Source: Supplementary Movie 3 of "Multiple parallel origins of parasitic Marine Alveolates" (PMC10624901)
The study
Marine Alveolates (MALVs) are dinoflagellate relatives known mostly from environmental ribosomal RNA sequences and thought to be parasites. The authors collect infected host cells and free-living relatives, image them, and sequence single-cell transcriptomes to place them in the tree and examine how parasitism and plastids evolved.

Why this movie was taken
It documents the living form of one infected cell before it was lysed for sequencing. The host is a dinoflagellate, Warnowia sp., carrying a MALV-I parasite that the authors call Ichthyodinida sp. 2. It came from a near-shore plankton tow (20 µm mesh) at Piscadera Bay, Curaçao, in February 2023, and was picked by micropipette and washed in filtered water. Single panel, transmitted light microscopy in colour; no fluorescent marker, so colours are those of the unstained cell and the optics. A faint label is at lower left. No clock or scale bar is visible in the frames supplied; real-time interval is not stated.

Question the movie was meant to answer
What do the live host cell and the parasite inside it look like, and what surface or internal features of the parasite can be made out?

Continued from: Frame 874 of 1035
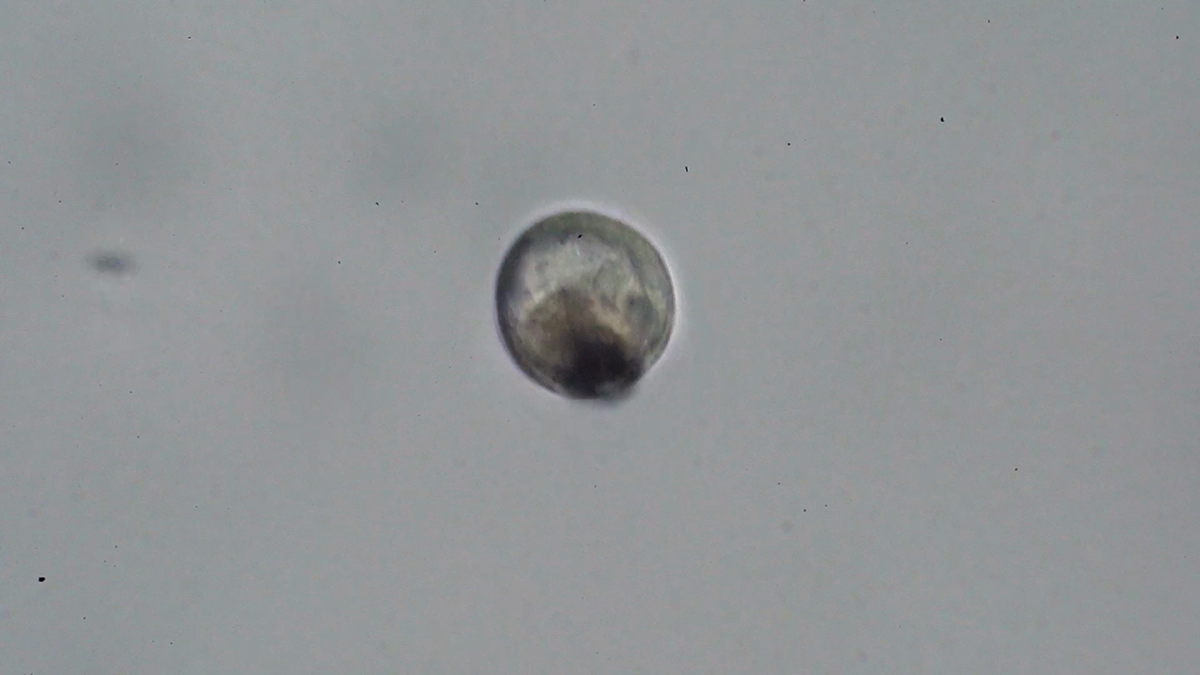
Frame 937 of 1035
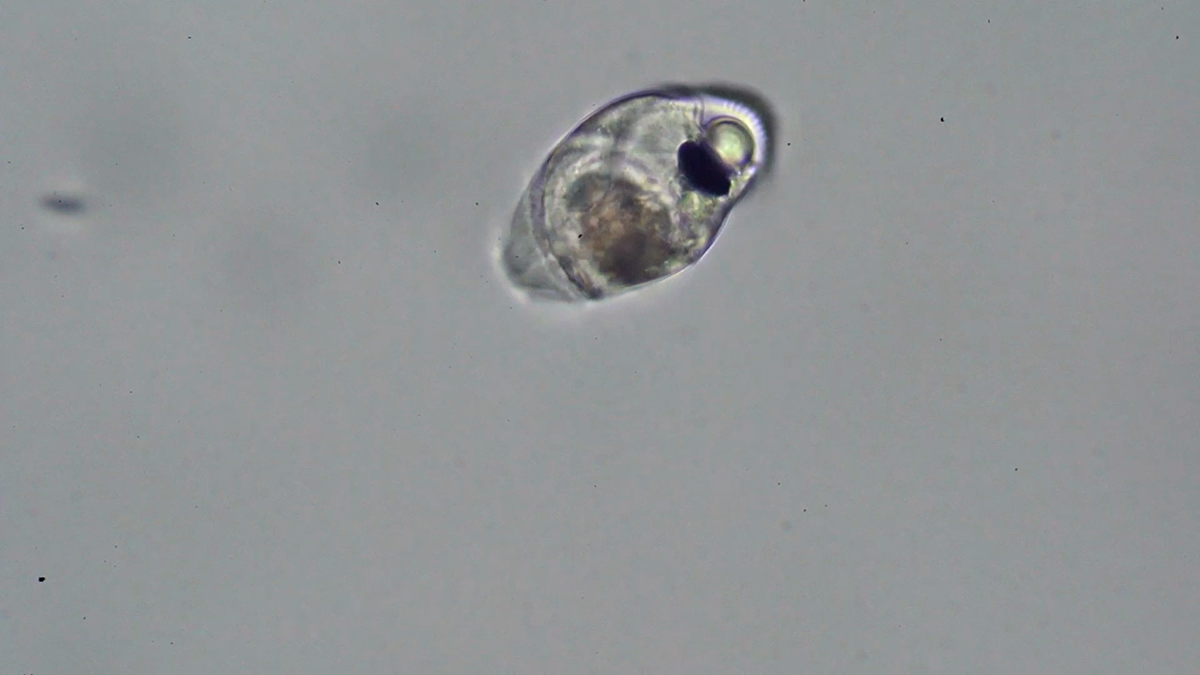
The host pitches out of its end-on pose into full side view, then turns through roughly 40° with the ocelloid leading. After an early field shift, the nearby particle stays almost still while the host's centre advances about a quarter of a body length, so active swimming explains this better than drift, although the tilt contributes some displacement. The outline lengthens by about 60% with little net change in width, supporting tilt over stretching.

The bulge from my last note proves to be the ocelloid: a bright spot appears beside its pigment, then opens into the lens dome. Fine, regular scallops again follow the clear margin around it. Late in the turn they step along the margin relative to the lens, by an apparent fifth of their spacing every second frame, so the transverse flagellum is beating as the cell swims.

The presumed parasite looks rounded and granular from both end-on and side views, with a darker rear globule and a greyer lobe alongside. It is therefore a substantial, roughly spherical body, but a food vacuole remains possible. No spores or distinct parasite surface pattern are visible.

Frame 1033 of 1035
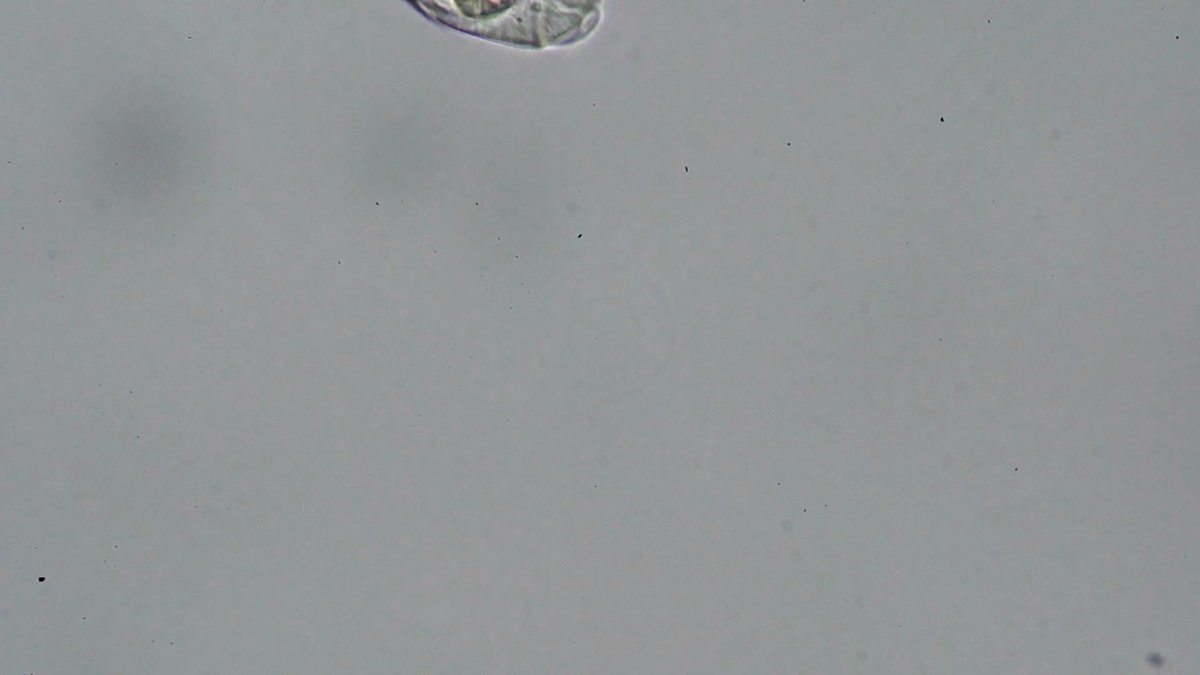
The host swims ocelloid first while steering through roughly 100°, and the nearby particle stays almost still as it advances about a third of a body length. This favours flagellar propulsion over drift. Only the last, fastest stretch, when the particle also shifts and leaves view, is mainly the observer moving the field.

As the cell rolls and focus deepens, the presumed parasite becomes very clear: a nearly spherical, sharply edged body with brown granules, a dense globule and a faceted, refractile inclusion. The clear vesicle I described as abutting it now seems to lie within the same rounded boundary, so it may be a parasite vacuole or reserve, or part of a shared host compartment. A food vacuole still cannot be excluded by appearance.

The groove notches the flank, with small globules along it, and the rear lobe shows pale, branching lines, probably folds or cytoplasmic strands between vacuoles. Until the host leaves view, I see no spores, breach or parasite surface pattern.

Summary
A warnowiid dinoflagellate, driven by beating flagella, keeps swimming and steering while carrying a large body that is probably the MALV-I parasite. Relative to blurred particles that stay put for long stretches, the host swims ocelloid end first from the start, slowly for the most part but with brief lunges near frames 71-85, 393-405, 495-505, 545-553 and 627-650. It rolls and pitches to near end-on views around frames 410-470 and 850-890, and its changing outline is mostly tilt. The scalloped row beside the lens is the transverse flagellum: its waves move along the margin while lens and furrows stay fixed (frames 185-257 and 931-951). Several jumps, shared by the particles, are the observer moving the field (frames 260-287, 743-772, 855-888 and after about 1010), and field movement also helps carry the cell out of view after about 686.

Its ocelloid keeps a clear lens seated on dark retinal pigment, and winding furrows fit a girdle. A rounded, brown, granular body stays behind the ocelloid and turns with the cell, as if held in place. Related parasites feed and enlarge inside the host before dividing into spores, and one undivided body would fit that stage. I saw no division, spore release or host rupture before the cell left view at frame 1033.

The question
Partly. The movie shows the live host clearly: a smooth, intact, swimming cell with ocelloid, furrows and a beating transverse flagellum (side views near frames 30, 604 and 937). The likely parasite is a single, nearly spherical, sharply edged body with brown granules, a darker globule, a refractile inclusion and a clear vesicle beside or within it. The best views are near frames 59-90, 313-321, 457-477, 649-673, 795 and 1003-1017. Appearance alone does not exclude a food vacuole, and the pale region may be the host nucleus, which in Warnowia usually lies in the middle or upper half of the cell [PMC2694157], or could hide a pale parasite. In the paper's companion movies, Ichthyodinida sp. 1 inside Polykrikos is a large round body with a regularly folded margin, and Ichthyodinida sp. 3 carries surface ridges. I could make out no such folds or ridges here, nor parasite flagella, a definite parasite nucleus or independent movement.

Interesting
First, the infected host still beats its flagellum, lunges and keeps its ocelloid, whose lens repeatedly holds a bright spot against the pigment (notes at frames 394, 733 and 937). In a related genus the ocelloid responds to light and expresses a rhodopsin [PMC4348419]. The parasite may spare swimming and light sensing until late. I am confident of the beating and the intact shape, but not of light sensing, since any refractile sphere could make a bright spot. Compare lunges and light-evoked turning in infected and uninfected cells.

Second, the body keeps its place as the host rolls, pitches and lunges. It may be anchored, or simply packed in by cytoplasm; I am moderately confident it stays put. Electron tomography could reveal enclosing membranes, and parasite-specific rRNA FISH would test its identity.

Third, its dense globule, refractile inclusion and clear vesicle recur from several angles. They could be reserves stored before sporulation, parasite vacuoles or digested prey. I am fairly sure they are real, unsure what they are. Lipid and starch stains, plus following infected cells until spores form, would show whether they are used up.

